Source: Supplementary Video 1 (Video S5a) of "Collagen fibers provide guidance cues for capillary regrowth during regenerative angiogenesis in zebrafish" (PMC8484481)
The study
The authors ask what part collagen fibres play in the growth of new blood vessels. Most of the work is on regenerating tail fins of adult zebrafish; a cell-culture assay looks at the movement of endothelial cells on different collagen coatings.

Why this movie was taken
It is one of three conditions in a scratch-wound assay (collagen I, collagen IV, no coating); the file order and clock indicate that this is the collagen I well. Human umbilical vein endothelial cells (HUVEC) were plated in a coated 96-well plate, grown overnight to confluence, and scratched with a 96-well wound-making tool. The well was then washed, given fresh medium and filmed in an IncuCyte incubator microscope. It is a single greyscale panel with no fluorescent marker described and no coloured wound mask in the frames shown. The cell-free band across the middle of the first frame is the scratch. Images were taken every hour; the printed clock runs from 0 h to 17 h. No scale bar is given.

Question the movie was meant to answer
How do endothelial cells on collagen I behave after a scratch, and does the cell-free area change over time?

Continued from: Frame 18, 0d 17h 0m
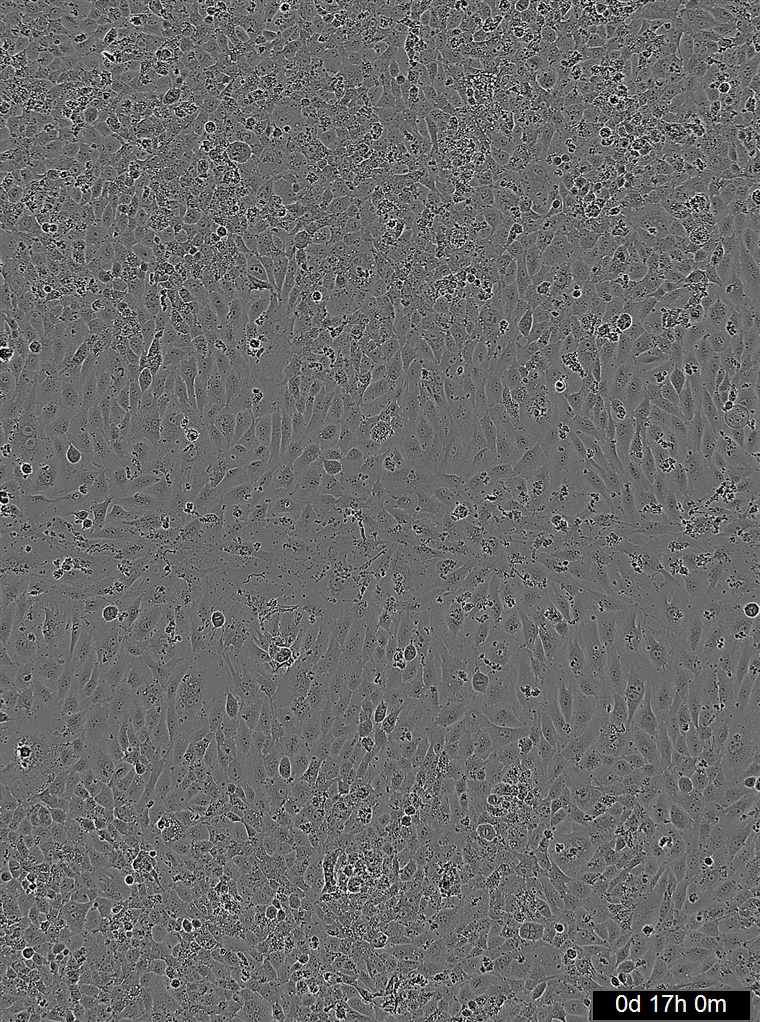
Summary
Endothelial cells close a gap by coupling actin-driven protrusion at a free edge to adhesion below and junctions behind. Here, human umbilical vein endothelial cells on collagen I began retracted and partly rounded at 0 h, then respread and formed a scalloped lamellar border by 1–2 h. By 3 h cell bodies in the first rows of the lower front were already moving with their edge, while the upper edge still advanced mainly by thin lamellae; by 6 h both sides migrated collectively. The gap shrank to a little over half its starting width by 8 h and about a fifth by 13 h. Front cells moved furthest while rows behind elongated and lagged, consistent with traction passed back through junctions, as leader cells pull followers through VE-cadherin contacts in other work (PMC8110786), although no force or junction marker was imaged. An early leader lobe lost its lead by 8 h, so leadership was temporary. Opposing fronts bridged unevenly around 16 h and interleaved by 17 h. Probable divisions occurred throughout and on both sides, but migration accounts for most closure.

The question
The cell-free area falls steadily and is nearly gone at 17 h. The endothelial cells respond by respreading, extending lamellae and then migrating as a mostly connected sheet from both sides. The frames at 0, 2, 8, 13 and 17 h show this clearly. The movie therefore answers the descriptive question for this well, except that final sealing is uncertain, because thin smooth patches at 17 h could be bare coating or flat lamellae. Some early gap loss reflects recovery from handling. The companion wells start with gaps of similar width but close later: the gap halves at about 8 h on collagen I, 10–11 h on collagen IV and 12 h without coating, and at 17 h roughly a sixth remains on collagen IV and a quarter without coating. This fits faster closure on collagen I, but it compares one well each, and the uncoated well also carries clumps of rounded cells from the start. Replicates are needed, and integrin blockade would show whether α2β1, the main collagen receptor for HUVEC migration (PMC9751114), is responsible.

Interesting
First, most isolated cells in the gap spread and change shape from 1–2 h but stay put while the sheet advances. Sustained direction may require neighbours. Injury from scraping is an alternative, although one isolated cell near the lower front probably entered mitosis at 5 h and was flat again by 6 h, so not all were badly damaged. I am moderately sure of the pattern. Tracking sparsely seeded healthy cells on the same coating, with and without VE-cadherin blockade, would test it.

Second, the fronts differ: from 8–11 h several upper leaders lie along the margin, while lower cells are spindle-shaped and point into the gap, and lower bodies joined the advance earlier. Scrape lines may guide the upper cells, or an actin cable may hold them. Confidence is low from one well. Barrier-insert gaps without scraping, plus live actin imaging, would separate these.

Third, rounded cells with a central bar appear from 2 h onward, near both fronts and once in the gap itself, and several are flat or divided an hour later. Stretch promotes division through Piezo1 in epithelia (PMC12571905), but the early cases precede most of the stretching, so released contact inhibition or ordinary cycling may explain them better. Mitosis is likely, its cause speculative. A DNA reporter, EdU, Piezo1 inhibition and an unscratched well would test these.

